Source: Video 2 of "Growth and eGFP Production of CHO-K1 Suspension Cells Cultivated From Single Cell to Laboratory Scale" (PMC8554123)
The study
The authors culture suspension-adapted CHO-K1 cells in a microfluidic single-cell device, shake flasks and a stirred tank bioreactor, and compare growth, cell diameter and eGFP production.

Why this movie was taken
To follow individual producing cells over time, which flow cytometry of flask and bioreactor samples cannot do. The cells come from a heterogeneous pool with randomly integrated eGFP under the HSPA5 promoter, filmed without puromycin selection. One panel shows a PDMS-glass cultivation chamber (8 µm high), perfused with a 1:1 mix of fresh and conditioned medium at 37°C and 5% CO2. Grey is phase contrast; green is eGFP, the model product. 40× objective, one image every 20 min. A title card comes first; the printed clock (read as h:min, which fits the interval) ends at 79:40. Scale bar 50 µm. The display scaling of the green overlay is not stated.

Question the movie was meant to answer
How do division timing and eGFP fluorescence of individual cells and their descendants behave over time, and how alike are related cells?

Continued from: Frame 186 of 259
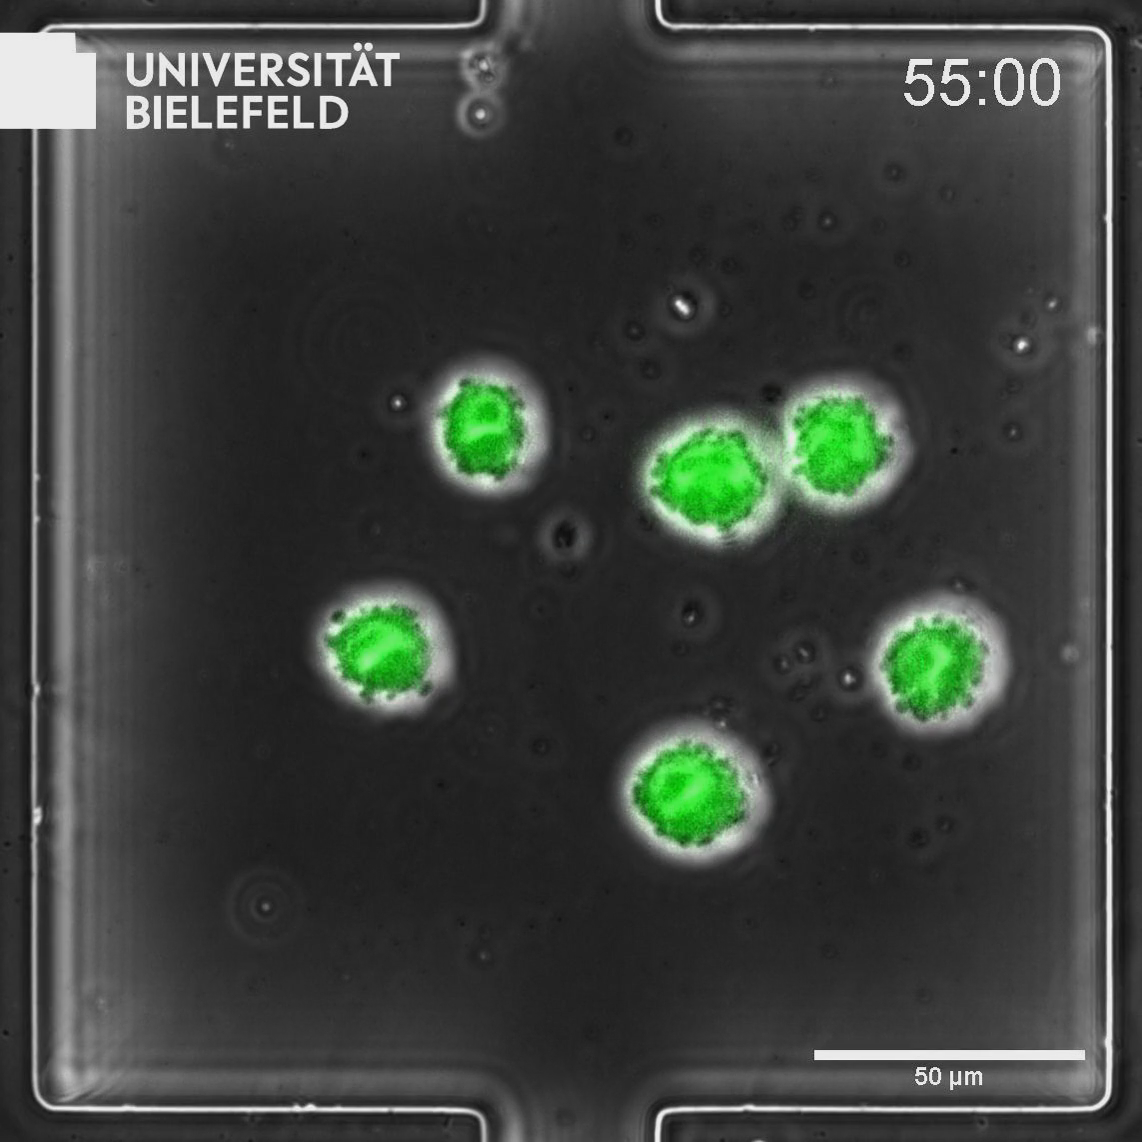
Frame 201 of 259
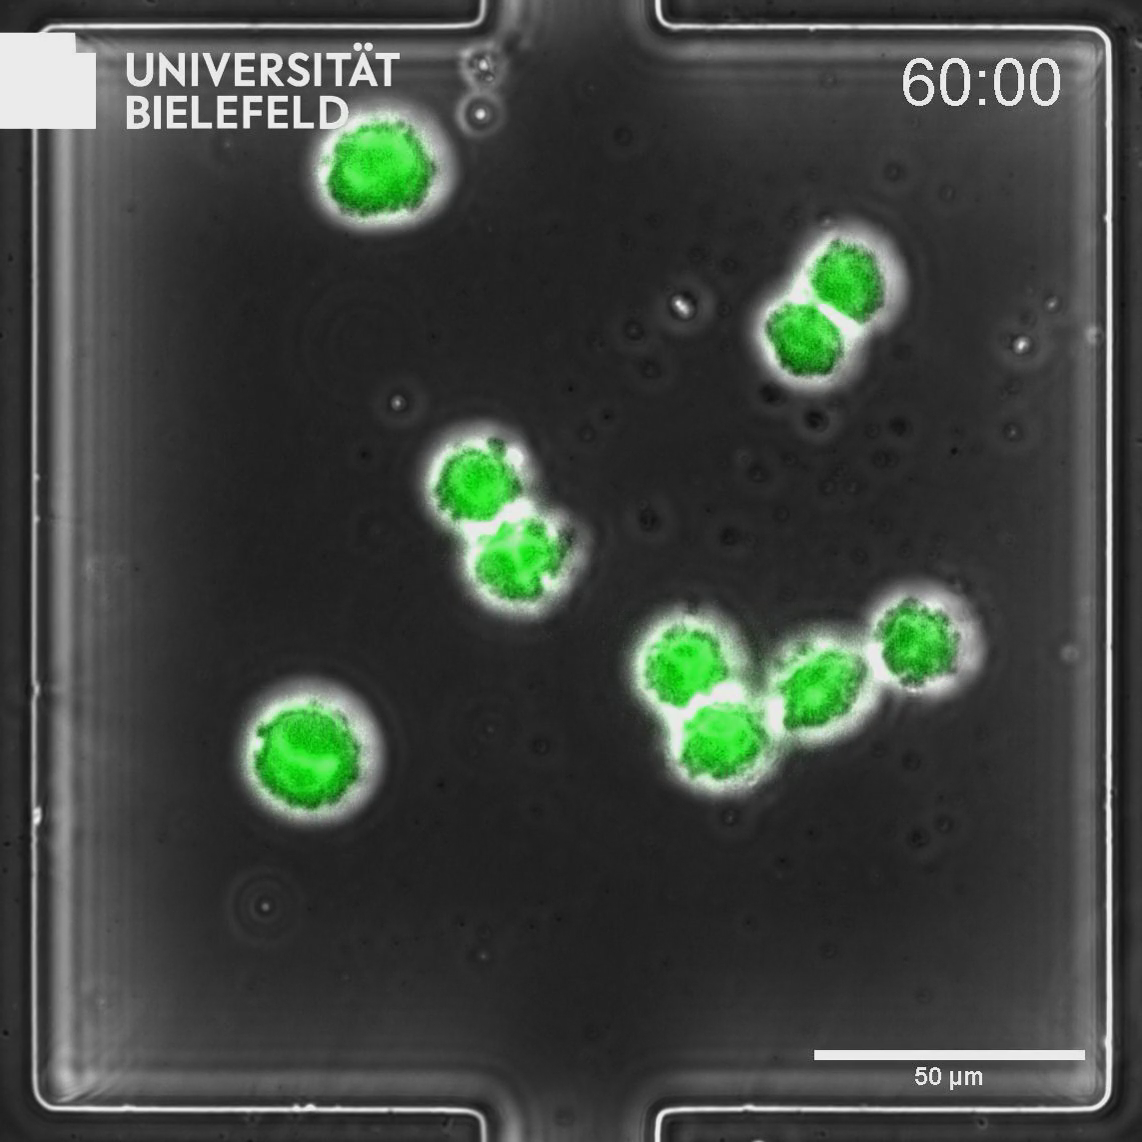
Four of the six CHO cells divide within about an hour, giving ten cells, and close relatives go together. At 58:20 two cells are smooth, round and about 20 µm across, as expected when rising cortical tension and osmotic swelling round a cell for mitosis [PMC7423972]. By 58:40 both have split, a third splits by 59:00 and a fourth, rounded at 59:20, by 59:40, so rounding and cleavage take well under an hour. Knobs return on the daughters, so this blebbing subsides during mitosis.

Followed through the interval, the two daughters of the smaller-born sister divide after 14 h 20 min and 14 h 40 min, and the two daughters of her first-dividing niece after 12 and 13 h. Sisters therefore time their cycles alike, and the branch that began with a long cycle has returned to an ordinary one. The two undivided cells are also sisters, the last-born, only about 11 h old, so their large size of about 19 to 20 µm has not yet brought division.

Each daughter pair is nearly equal, about 13 to 15 µm, with similar eGFP, as halving of a shared cytoplasm predicts; slight dimming after division probably reflects thinner cells.

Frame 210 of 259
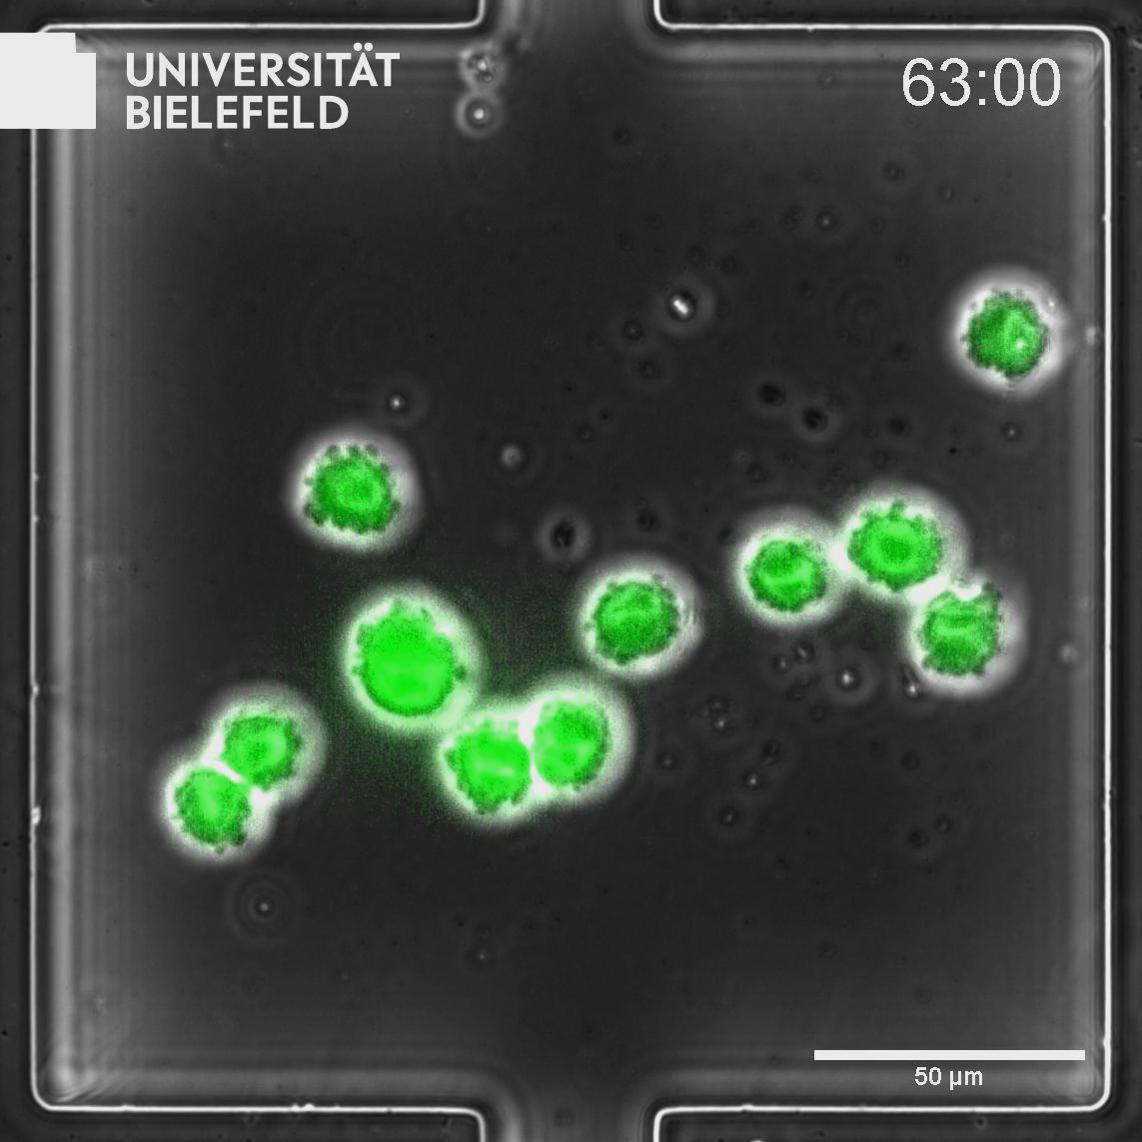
A fifth CHO cell divides, bringing the chamber to eleven and leaving only its own sister undivided in the previous generation. The dividing cell still carries blebs at 61:00, is smooth and round at 61:20 and is two touching daughters of about 14 to 15 µm by 61:40, with knobs back at once. Its cycle took 13 h, so it divided later than the first four mainly because it was born later.

The remaining sister is about 20 µm wide, now more than 14 h old, and the brightest cell, its signal about a quarter higher than at 60:00. A longer interphase probably lets it keep accumulating eGFP and thicken, without halving its pool; higher HSPA5-driven expression or stress is also possible. However, two cells beside it brighten by about a tenth to a quarter within an hour and a haze appears between the clustered cells, so stray light probably exaggerates the difference.

The younger cells part and re-pair with different neighbours, so contact alone no longer identifies sisters.

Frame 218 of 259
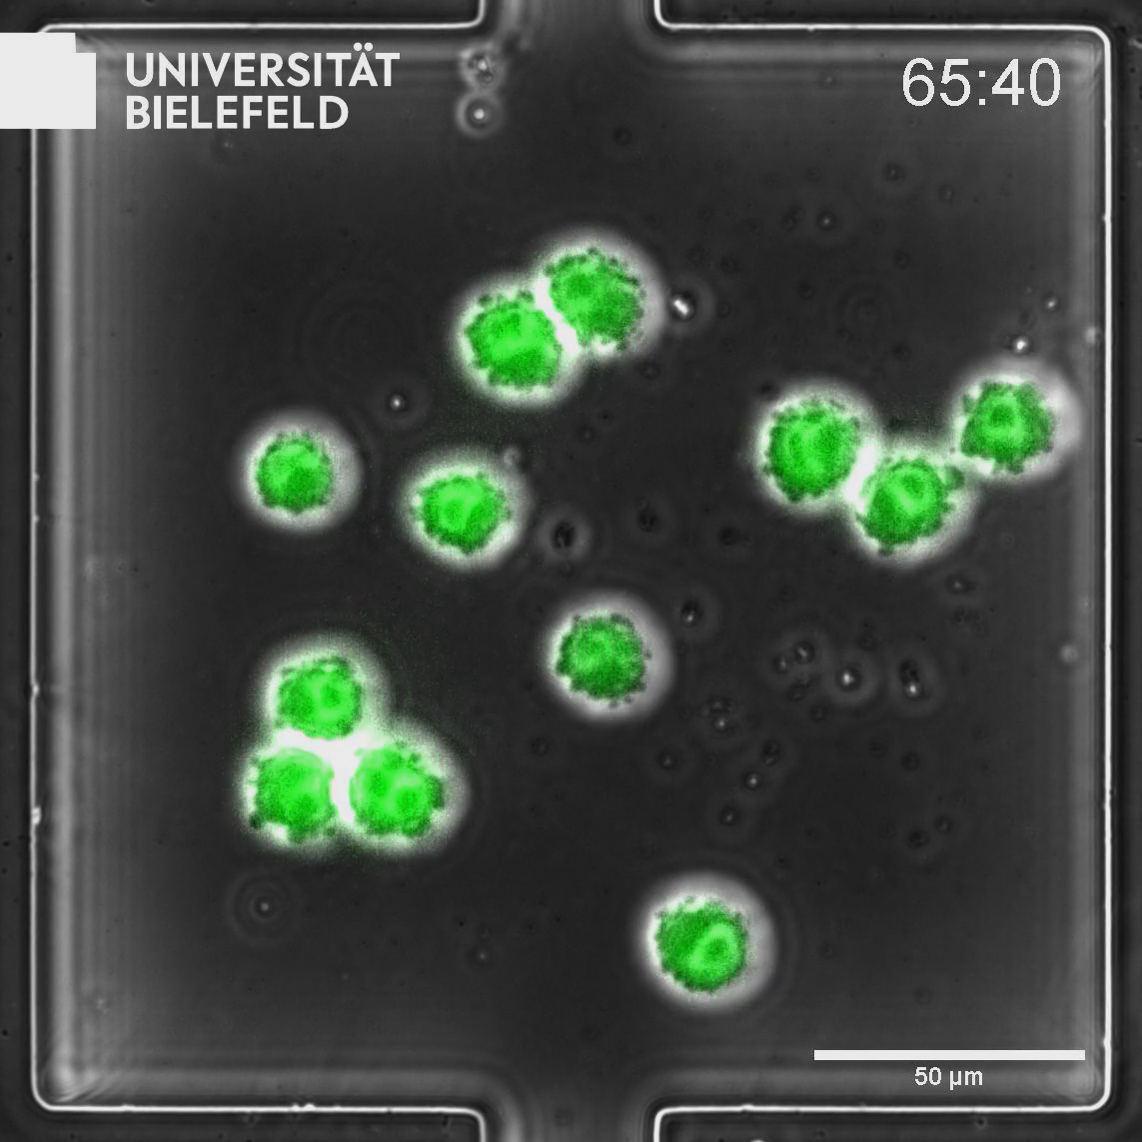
The last cell of the previous generation divides, so all six have now doubled to twelve within 5 h. At 63:00 the lagging cell still carries blebs, by 63:20 it is smooth and round, and by 63:40 two touching daughters have replaced it, with knobs back by 64:00. Its cycle took 15 h, against 13 h for its sister. In this generation cycles ran from 12 to 15 h, and the three sister pairs differed by only about 20 min, 1 h and 2 h, so relatives time their divisions closely without matching exactly.

The daughters start slightly brighter than most cells although they are among the smallest, then come within the range of the others as they separate from their neighbours. The mother's exceptional brightness was thus not passed on as a clear high-producer state. Splitting halves the pool without lowering its concentration, so her glow probably reflected thickness and light spread; some neighbours that had brightened also dim, supporting this.

The newest daughters appear apart by 64:40, although an unresolved bridge could persist. The other cells reach roughly 16 to 19 µm, consistent with renewed interphase growth.

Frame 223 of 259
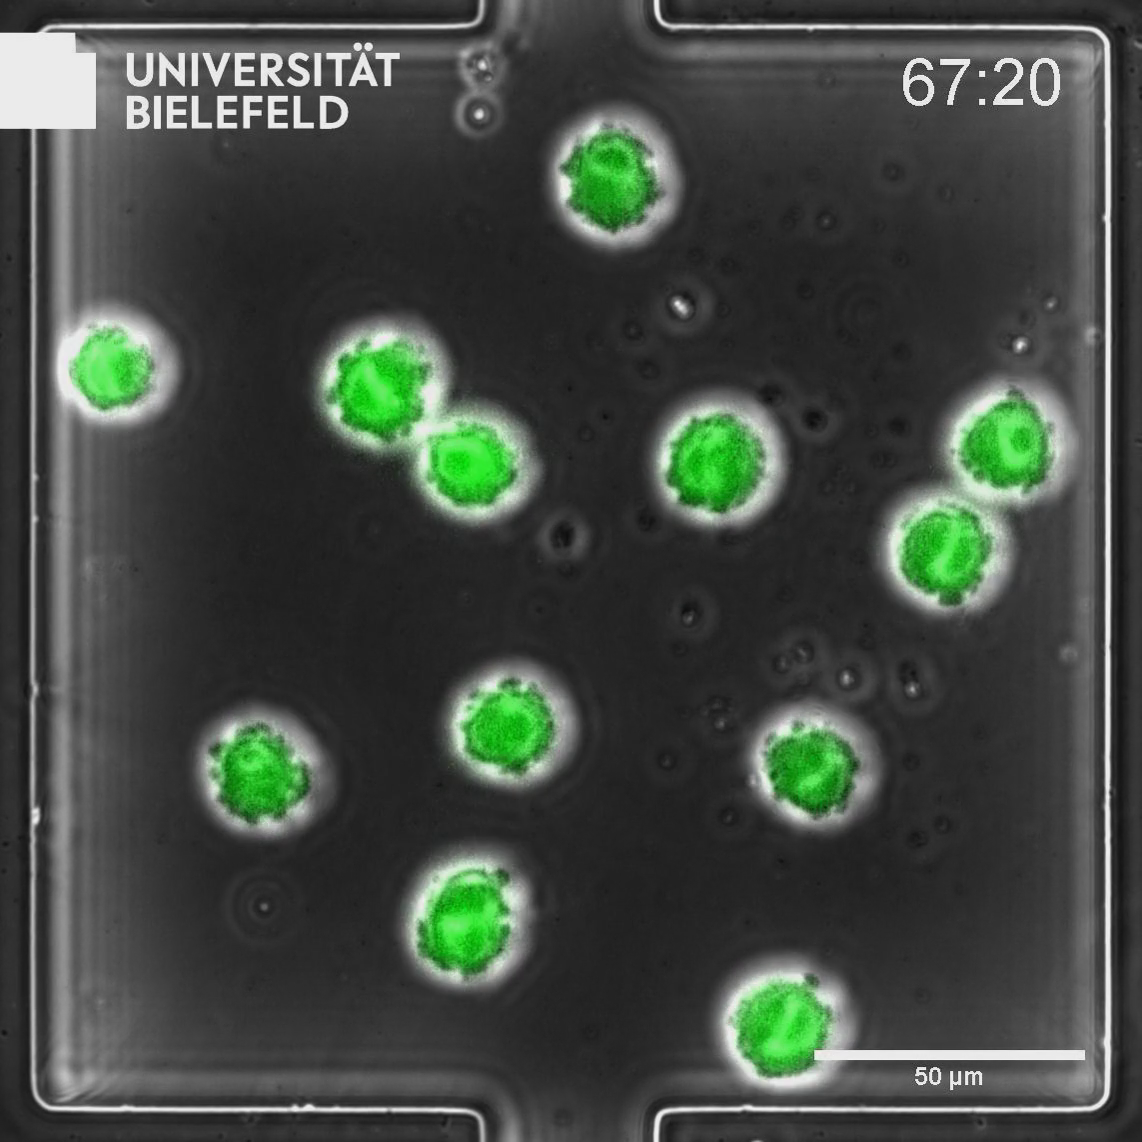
All twelve CHO cells remain in interphase, and none divides over these 100 min. Every cell keeps its surface knobs, and none takes on the smooth, round form that preceded the recent divisions. The oldest of this generation were born at 58:40, less than 9 h ago, while no cycle so far has been shorter than 12 h, so the quiet spell is expected. Most cells are roughly 16 to 19 µm across and widen by somewhat under 1 µm on average, as slow interphase growth predicts.

The cells mainly scatter: a touching trio breaks up, the three-cell chain loosens, and one cell leaves its partner to be replaced by another. Some travel up to about 40 µm in different directions, so uniform flow alone cannot explain it; random wandering of suspension CHO cells is known from similar chambers [PMC9995442]. Blebs pushing against the confining surfaces may help, as in other confined, weakly adherent cells.

The trio's eGFP signal falls as its members separate, too quickly for eGFP turnover, so light spread is the likely cause. A cell reaching the chamber wall looks paler and brighter, but only because the wall glows in phase contrast; its eGFP does not rise.

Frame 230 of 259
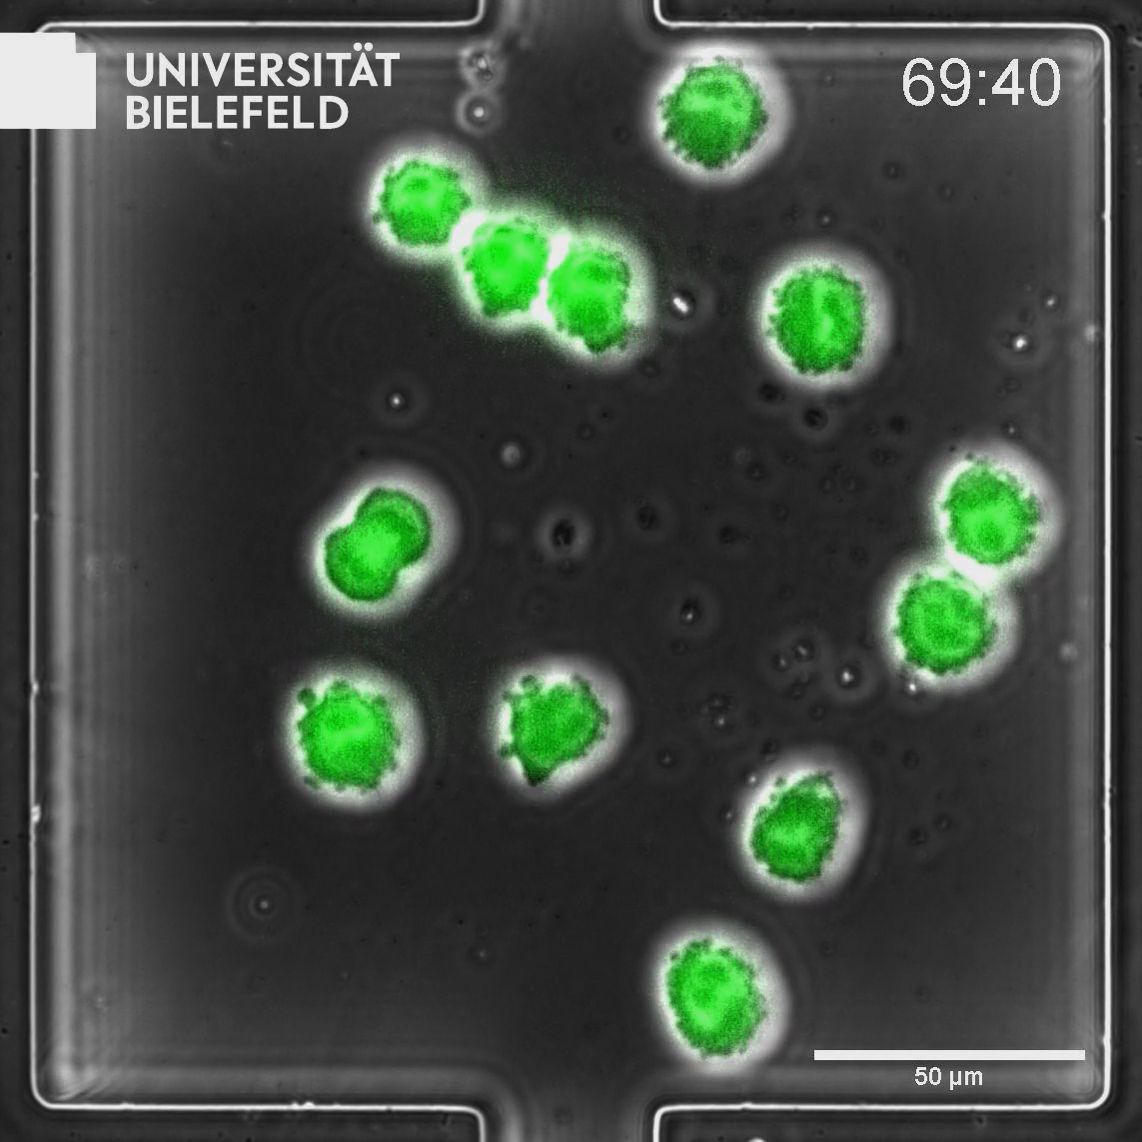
The next round of division begins: one of the twelve CHO cells is in cytokinesis at 69:40, its smooth body pinched into two similar lobes, with opposing notches where an actomyosin ring is probably tightening. At 69:20 the cell in this place was still single and knobbly, so bleb loss, mitotic rounding and furrowing appear to fit within about 20 min, unless chromosomes were already condensing beneath the blebs. Followed through one close contact around 68:40, it is one of the earliest-born cells, from 58:40, so its cycle took about 11 h, the shortest seen yet. Abscission is not visible, and eGFP fills both lobes, as expected for a protein shared through the cytoplasm.

The other eleven keep their blebs and remain in apparent interphase, several now 18 to 20 µm across, so more divisions may follow.

The cell at the chamber wall loses its pale look as soon as it moves away, while its eGFP is as strong as before, so the wall's phase-contrast glow, not HSPA5-driven expression, had changed its appearance.

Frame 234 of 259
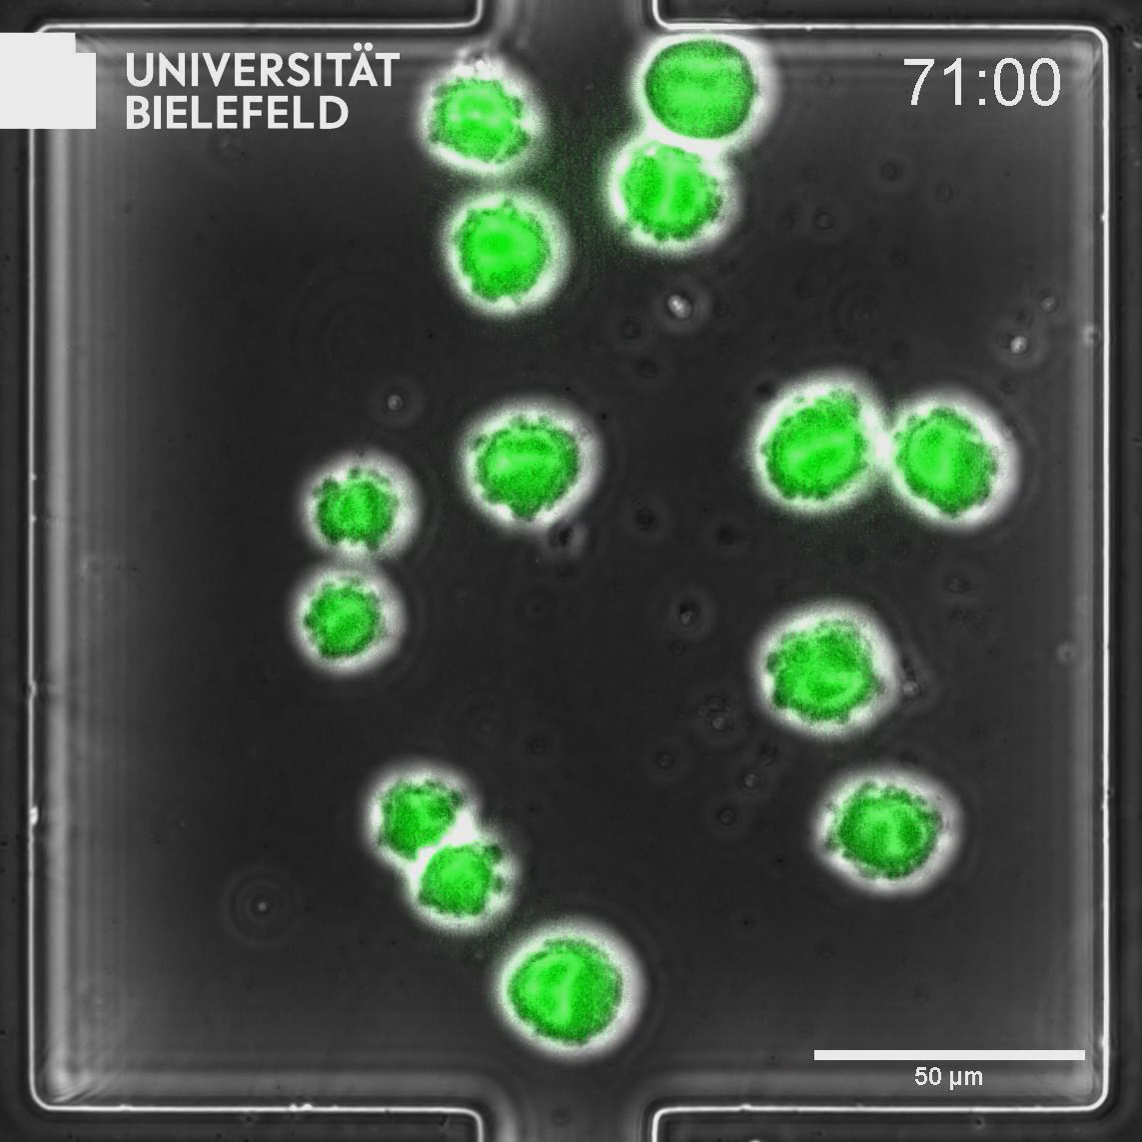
Two CHO cells complete division in this interval, bringing the chamber from twelve to fourteen, and a third is probably entering mitosis. The furrowed cell has become two touching, knobbly daughters by 70:00, confirming that it was in cytokinesis and showing that blebs return within about 20 min. Another cell, still knobbly at 70:00, is round and mostly smooth at 70:20, and two daughters have replaced it by 70:40.

By the best tracking these two mothers are sisters, born together at 58:40, so their cycles of about 11 and 12 h again lie close together. Near the opening, a cell knobbly at 70:40 is smooth and about 20 µm wide at 71:00, the form that preceded earlier divisions, about 12 h after its own birth at 59:00. The oldest cells are thus going first, and birth timing is carried into the next cycle.

The four newborns are each about 14 to 16 µm across and nearly equal within pairs, again indicating symmetric partition. The first pair's eGFP looks dim but evenly matched; having looked brighter beside another cell at 70:20, it probably reflects thin bodies and less stray light rather than reduced expression.

